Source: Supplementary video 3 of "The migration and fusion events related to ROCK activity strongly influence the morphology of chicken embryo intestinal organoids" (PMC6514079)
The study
The authors culture intestinal epithelial fragments from 19-day-old chicken embryos in a 1:1 Matrigel mixture on porous inserts, film the organoids that form, and test how bacterial lipopolysaccharide and the ROCK inhibitor Y-27632 affect them. The cultures contain epithelial cells and some myofibroblasts.

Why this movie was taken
It is part of the basic description of organoid behaviour, here in an already established culture. It shows one field in greyscale transmitted light on an inverted microscope (5x or 10x objective), with no fluorescent marker. No treatment is given for this movie; it is probably the standard medium without LPS or inhibitor. The caption says two frames per hour between 24 and 48 h of culture. The printed clock runs from 0000 to 16:00, probably hours and minutes from the start of the clip; with 58 frames this does not match the stated interval, so the exact timing is unsure. Scale bar 50 µm.

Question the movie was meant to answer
What, if anything, do individual organoids do over time in position, orientation, shape and contact with their neighbours?

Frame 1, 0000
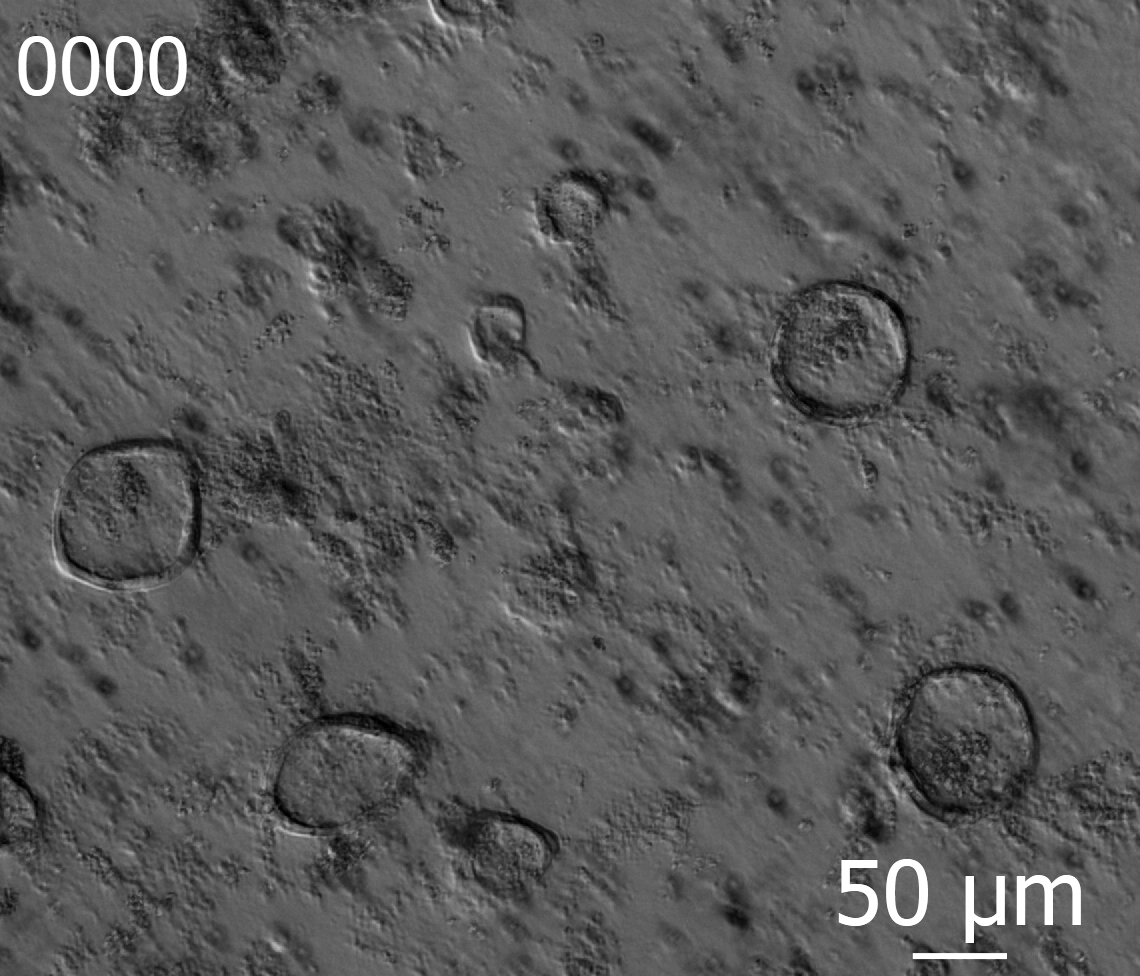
The embryonic intestinal epithelium has closed into hollow cysts, each probably a single layer of cells sealed by junctions around a fluid-filled lumen. In intestinal organoids generally, epithelial cells resting on laminin-rich matrix pump ions inward, water follows, and the resulting pressure stretches the wall against its actomyosin tension. Cell traction on the matrix, or pulling by myofibroblasts, can then move, turn or deform the whole cyst. The experiment asks whether these established organoids stay put or shift, rotate, reshape and meet their neighbours.

At the start, four larger organoids about 70–80 µm across have thin, smooth walls, which suggests inflated lumens. Two are nearly round, as expected if pressure and wall tension are balanced. One is squarish and another is oval with a thickened, drawn-out end, so their walls are probably loaded unevenly by attached cells or matrix. Smaller cysts, some only about 30 µm wide, may be younger, less inflated or partly collapsed. Granular clumps overlie or fill several organoids, probably shed or dying cells, and could serve as landmarks for rotation if they lie inside. Granular material and scattered cells surround the cysts, but myofibroblasts cannot be identified without a marker. The large organoids are still separate; the oval one and its small neighbour are the closest pair.

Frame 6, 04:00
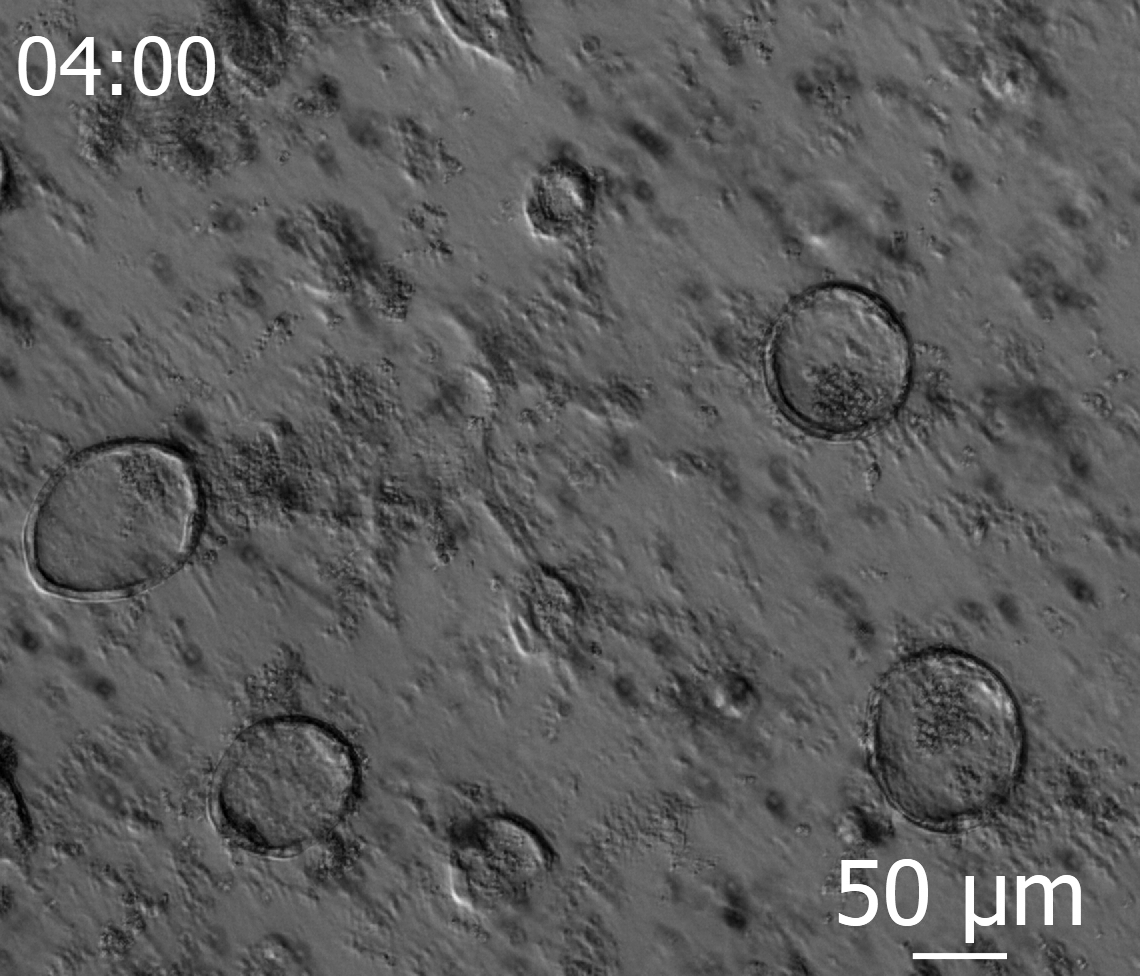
The organoids are actively moving, reshaping and probably turning. The granular matrix around them stays nearly fixed, so this is not field drift. The oval organoid keeps its drawn-out end through 03:00, then loses it by 04:00 and rounds up. It now sits about 30 µm farther from its small neighbour, as if an anchoring attachment let go and wall tension pulled the tip in. Pulling from the opposite side could also explain it.

The squarish organoid becomes an oval, and three of the large cysts show larger outlines, consistent with fluid secretion stretching the wall, although cell division or a focus shift could contribute. Their granular clumps change position inside the outlines, which supports luminal or wall-attached material. In the formerly squarish cyst, the clump goes from top to bottom, then back toward the top. This suggests rotation, but loose contents could tumble too.

One small cyst disappears from its place between 01:30 and 02:30, by collapse or by leaving focus. A thin strand later runs from near there to another small cyst, possibly a cell process or tensed matrix.

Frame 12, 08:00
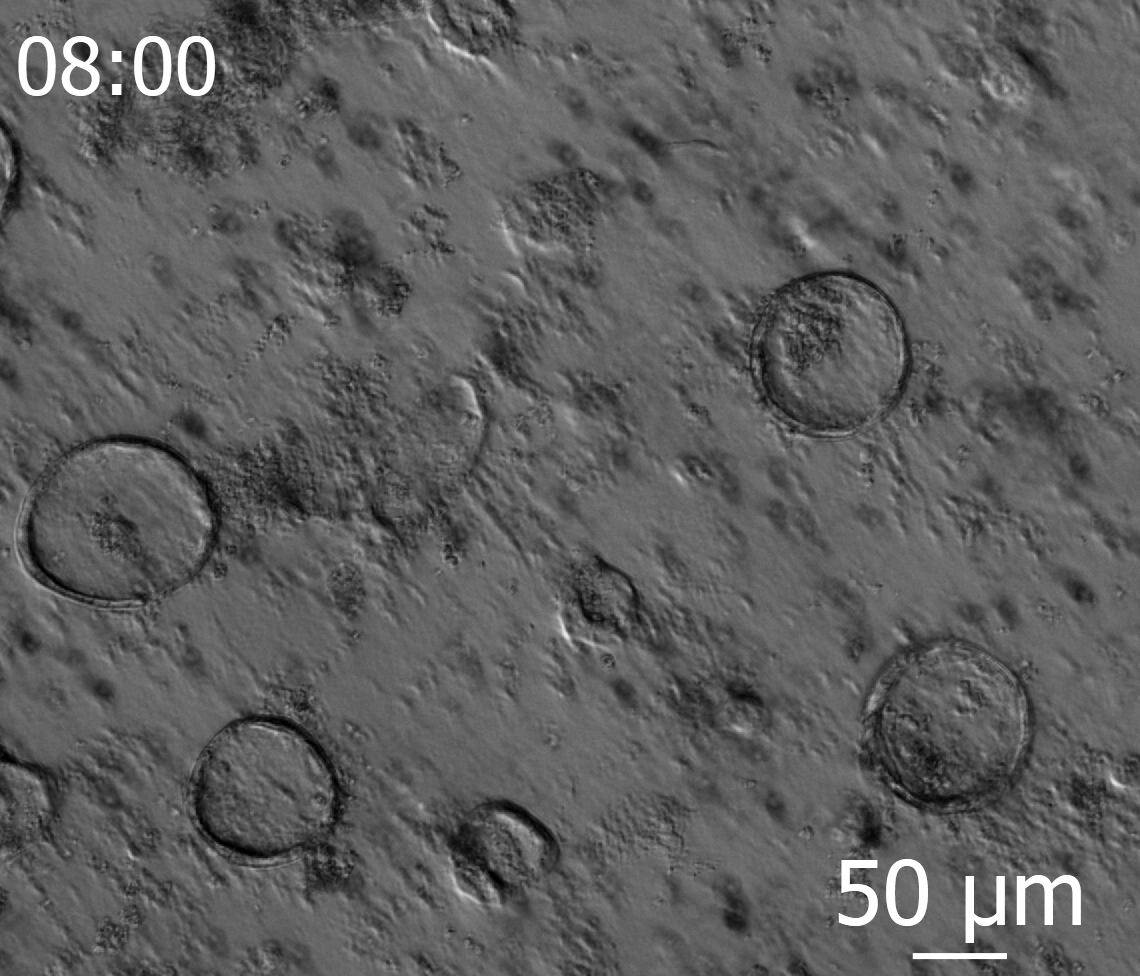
The large organoids keep inflating and settle toward spheres, as expected when luminal pressure is resisted by fairly even wall tension. The largest widens from about 95 to 105 µm, though it briefly regains a blunt corner around 06:30–07:30, so local pulling or stiffness still deforms it. Another goes from a tall oval to nearly round, about 90 µm across, with little change in area, so its wall mainly redistributes.

The organoid that has stayed round since the start now gives the best case for rotation. Its dense clump sweeps about 200° around the outline in one direction between 04:00 and 06:00. That would be roughly 1 µm/min at the wall, if cells crawling along the matrix carry the clump with them; loose contents could also swirl. By 06:30 the clump lies mid-outline and the circling stops. The clumps in the other large cysts reverse, so any turning there changes axis.

The smaller cysts are less stable. One loses its crisp wall and becomes a granular patch, by collapse or leaving focus. Another turns granular, shifts about 25 µm and regains a sharp outline by 08:00. The strand beside it fades, while a faint, larger curved wall emerges at the strand's far end, probably a cyst expanding or entering focus. The large organoids show no fusion.

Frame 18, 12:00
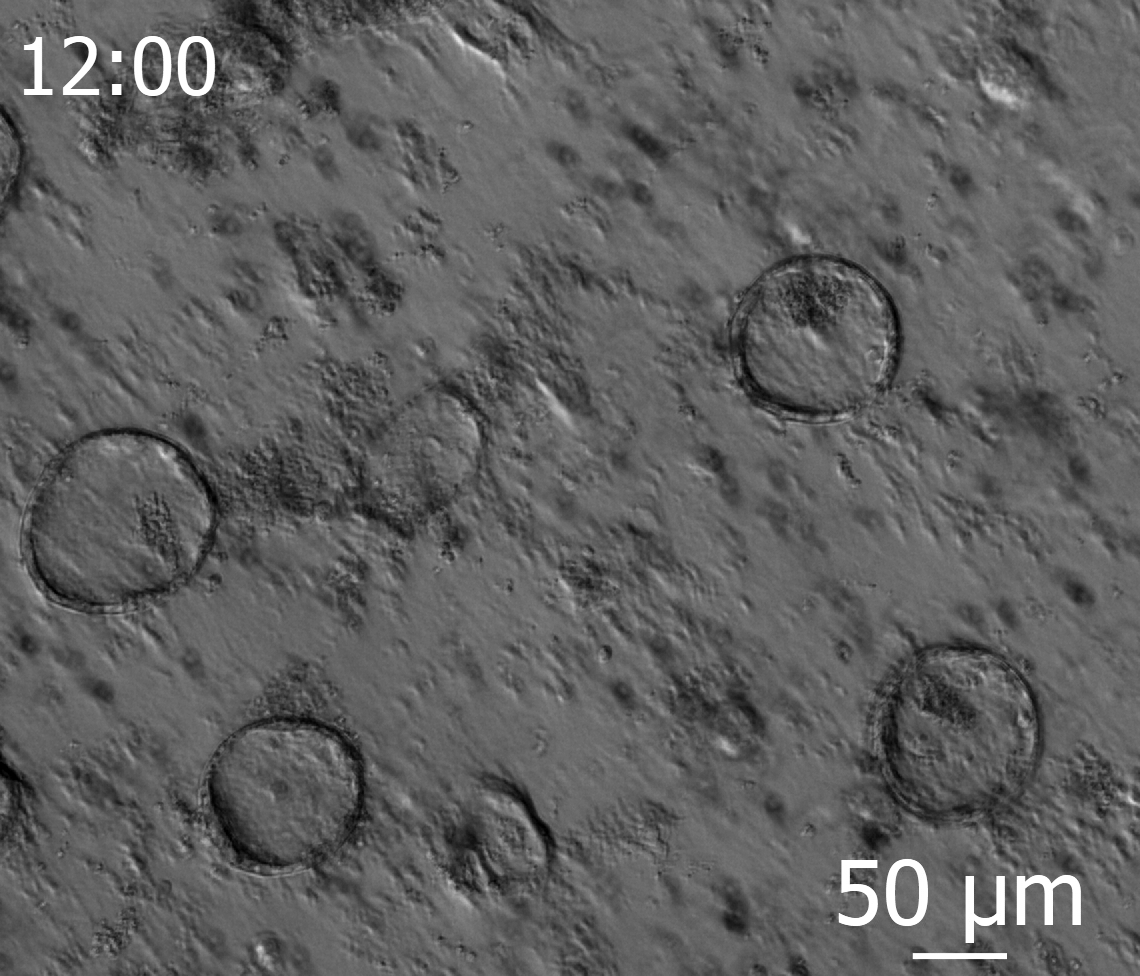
The organoid whose clump circled earlier no longer turns in a steady sense. Its clump moves back along one side from 08:30 to 10:00, opposite to the earlier direction, lies on the far side by 11:00, and advances another 70° or so in the new sense by 12:00. The jump of about half a turn between 10:00 and 11:00 fits either direction, so a full turn cannot be claimed. In other epithelial organoids, tracked nuclei show the whole cell layer rotating (PMC7903752). That is probable here, with a change of direction, although drifting luminal contents remain possible. A small bulge swells from this organoid's wall at 10:00 and is gone by 11:00, when the outline is briefly a wide oval, so its wall is unevenly loaded. The clumps in two other large cysts still reverse.

The large cysts wander by only about 10–15 µm, grow slightly at most, and still do not touch. The small central cyst develops an inner crease by 10:00, then fades to a granular patch by 11:00–11:30, which favours collapse over loss of focus. Meanwhile, the faint curved wall is revealed as a closed oval cyst.

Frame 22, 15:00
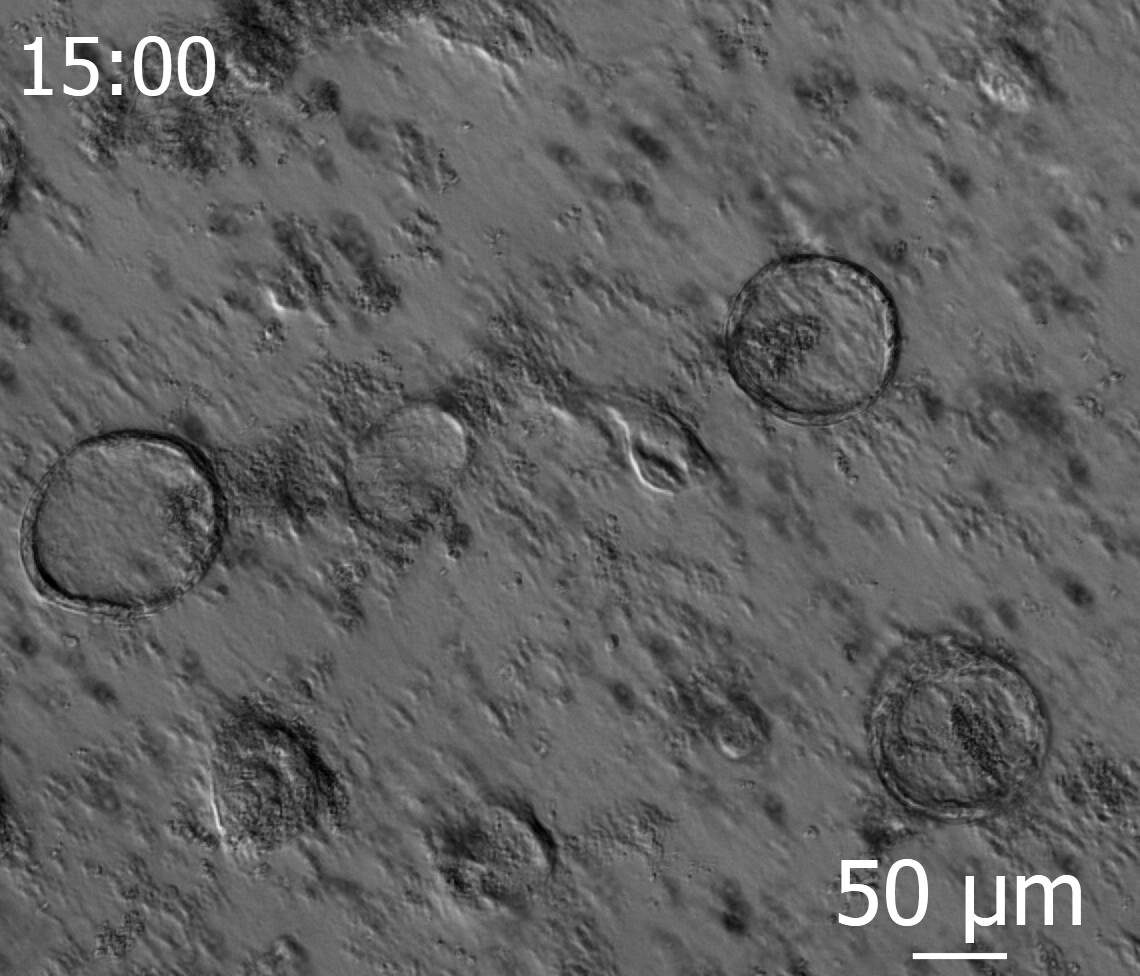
One large organoid loses its lumen, so the earlier contrast between stable large cysts and unstable small ones no longer holds. The formerly oval cyst is still about 80 µm wide and thin-walled at 13:30. By 14:30 its wall is thicker and granular around a smaller lumen, and by 15:00 only a compact granular mass remains, with a sharp edge near the old boundary, perhaps matrix left behind. Its neighbours stay crisp, which argues against focus loss. Fluid probably escaped through a breach in the junctions, letting stretched cells recoil; actomyosin contraction may have helped. Pancreas- and bile-duct-type organoids also inflate, suddenly collapse and expand again (PMC7903752).

The other large cysts stay inflated and separate. Their clumps cross the middle of the outlines, so no single-axis turn continues: the walls turn about changing axes, or luminal contents tumble. Between the central oval cyst and the organoid whose clump circled earlier, a folded structure comes into view by 14:30 and is sharp-edged at 15:00, possibly a crumpled cyst or tensed matrix.

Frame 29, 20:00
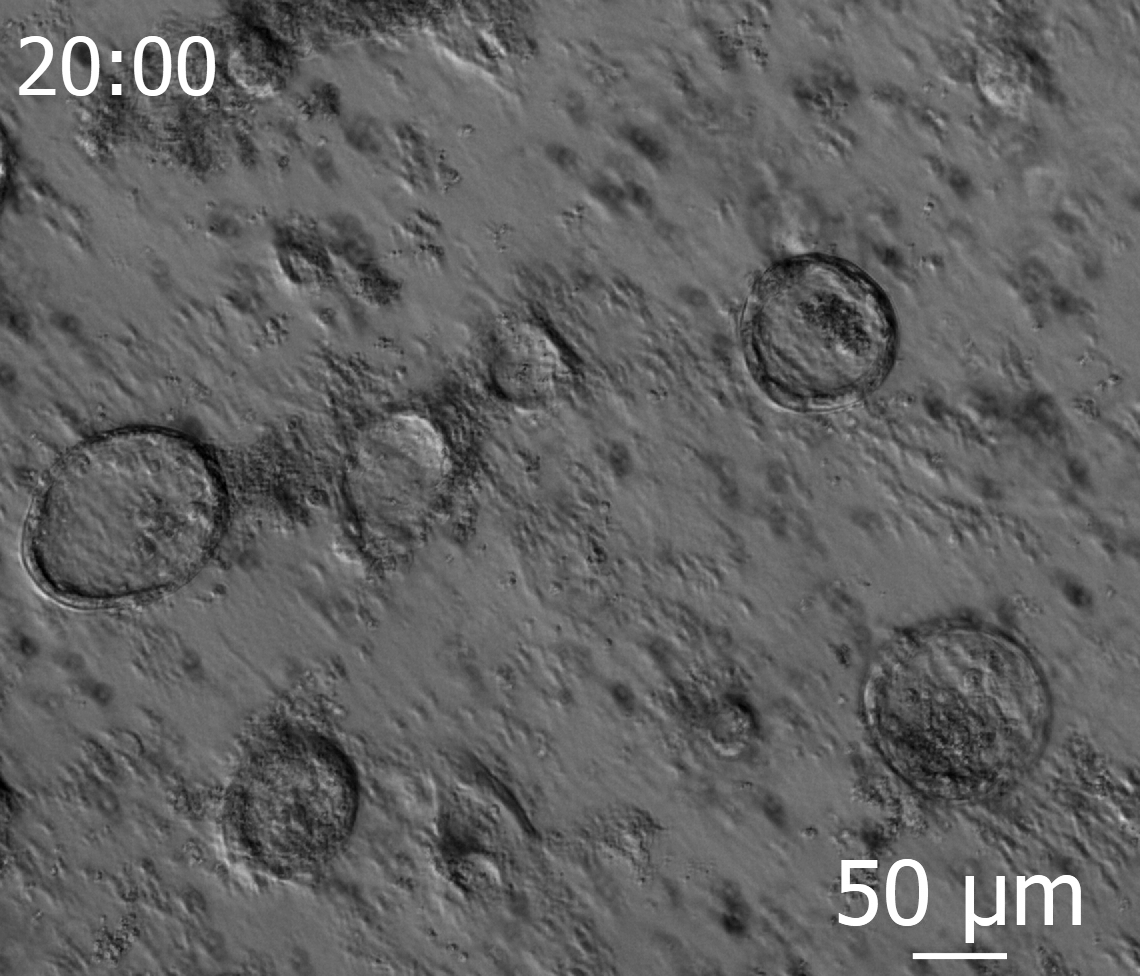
The deflated organoid is recovering. The compact mass left at 15:00 rounds up step by step, and by 20:00 a smooth curved wall encloses a granular interior about 75–80 µm across. The remaining epithelium has therefore probably resealed its junctions and resumed pumping fluid inward, which supports breach and recoil over death. A granular patch stays outside the new wall, perhaps shed cells. Its small neighbour loses its simple outline too, splitting by 17:00 into a curved sheet and a small clear vesicle.

The folded structure beside the central oval cyst is better read as a travelling cyst than as tensed matrix. It moves about 80 µm toward the oval cyst, some 25 µm of it in the last hour, staying spindle-shaped until 19:00 and then rounding. Crawling along the matrix or pulling by myofibroblasts could drive this; the two have not touched.

The organoid whose clump circled earlier loses fluid too, shrinking from about 92 to 82 µm after 18:30 as its wall thickens: a smaller leak or contraction that leaves the lumen open. Its clump still wanders. The largest cyst becomes oval, and small round bodies appear over its once clear interior by 19:00–20:00, probably cells being shed.

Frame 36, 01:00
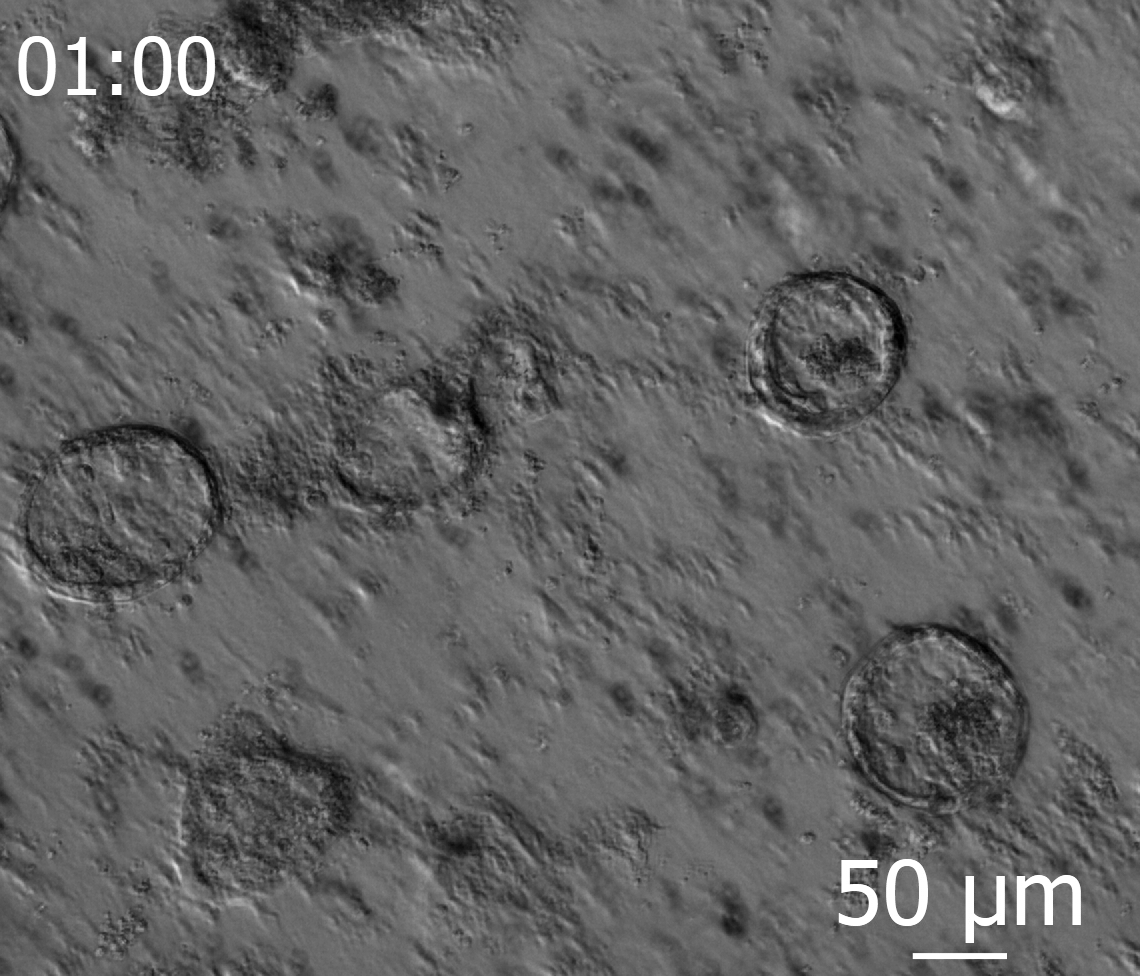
Two organoids now meet, while the recovering one fails to hold its shape. The travelling cyst and the central oval cyst, about 30 µm apart at 20:00, close the gap by 22:30–23:30. By 01:00, five hours on since the clock has passed midnight, they share a dark curved border. The oval cyst does part of the travelling, rounding up as its lower end retracts and its body shifts toward the partner. Traction through the shared matrix or between cells could draw them together. The border persists and the smaller partner turns granular, so this is contact, possibly overlap in depth, without visible fusion of lumens.

The deflated organoid becomes angular after 22:30, with straight edges between corners at 00:00, then a ragged granular mass. Resealing was therefore at best temporary. Its small neighbour loses its clear vesicle between 21:30 and 22:00, leaving a dark core with strands. At 00:00 the deflated wall is drawn out toward that core, so cells or matrix between them probably pull on it.

The other three large cysts stay inflated; their clumps still wander irregularly, consistent with turning about changing axes or tumbling contents. Two of them turn coarsely granular by about 22:00, as shed cells or a thicker, folded wall would make them.

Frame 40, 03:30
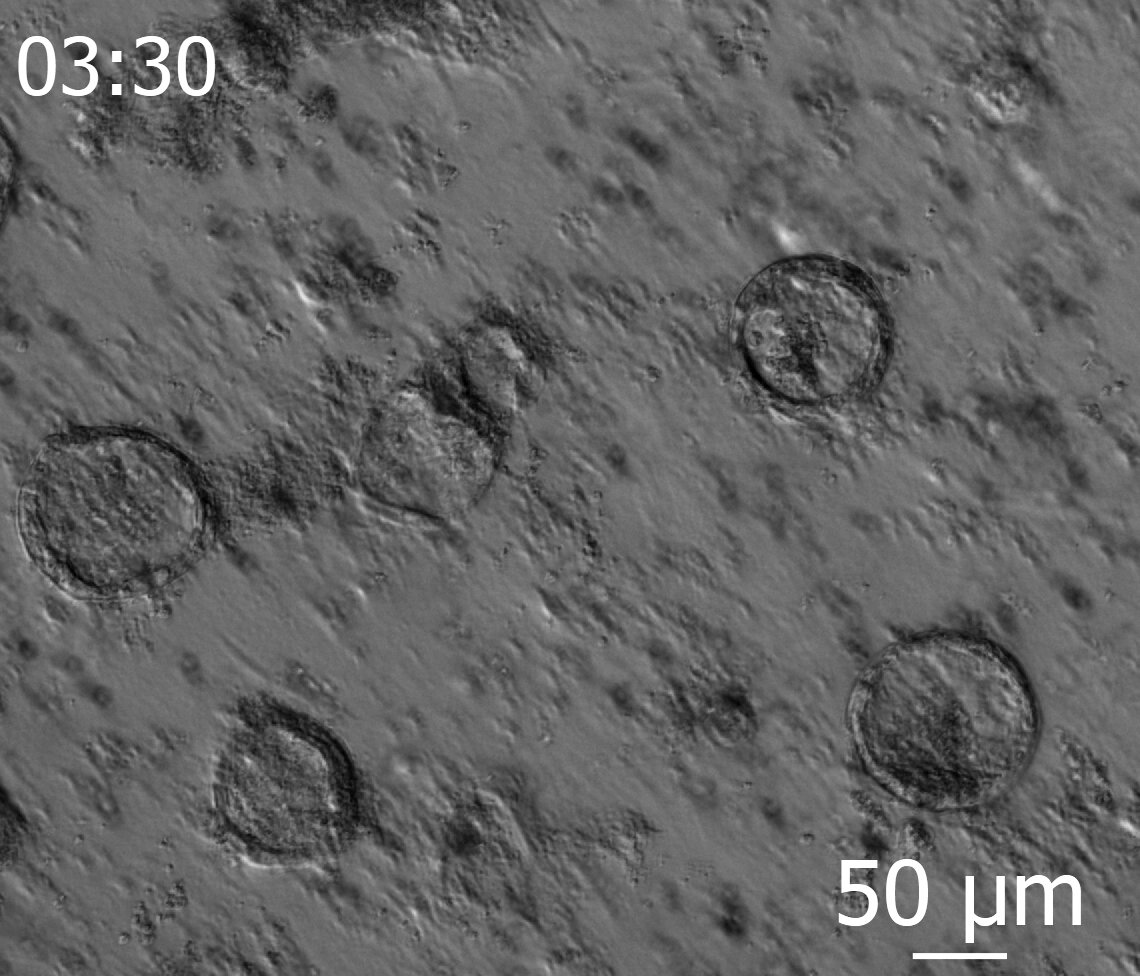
The deflated organoid is pulling itself together a second time, so the collapse was again not terminal. The ragged, angular mass draws in from about 105 to 90 µm in its longest dimension. A smooth curved wall appears on one side at 01:30 and extends around most of it by 03:00, before one flank thickens into a dark crescent by 03:30. The surviving cells probably reconnected first, with junction sealing and actomyosin tension rounding the sheet. The thick wall and granular interior suggest compaction more than reinflation; whether the seal holds is not yet clear.

The touching pair stays together through shape changes on both sides, with a dark granular wedge and boundary between them. Both outlines remain distinct, which supports adhesion or close apposition without lumen fusion. The sharp line under the larger partner at 03:30 could be a wall fold or matrix under tension.

The other large cysts stay inflated and shift by only about 10–15 µm. Their contents keep rearranging, with one clump swinging back and forth, so sustained rotation still lacks support.

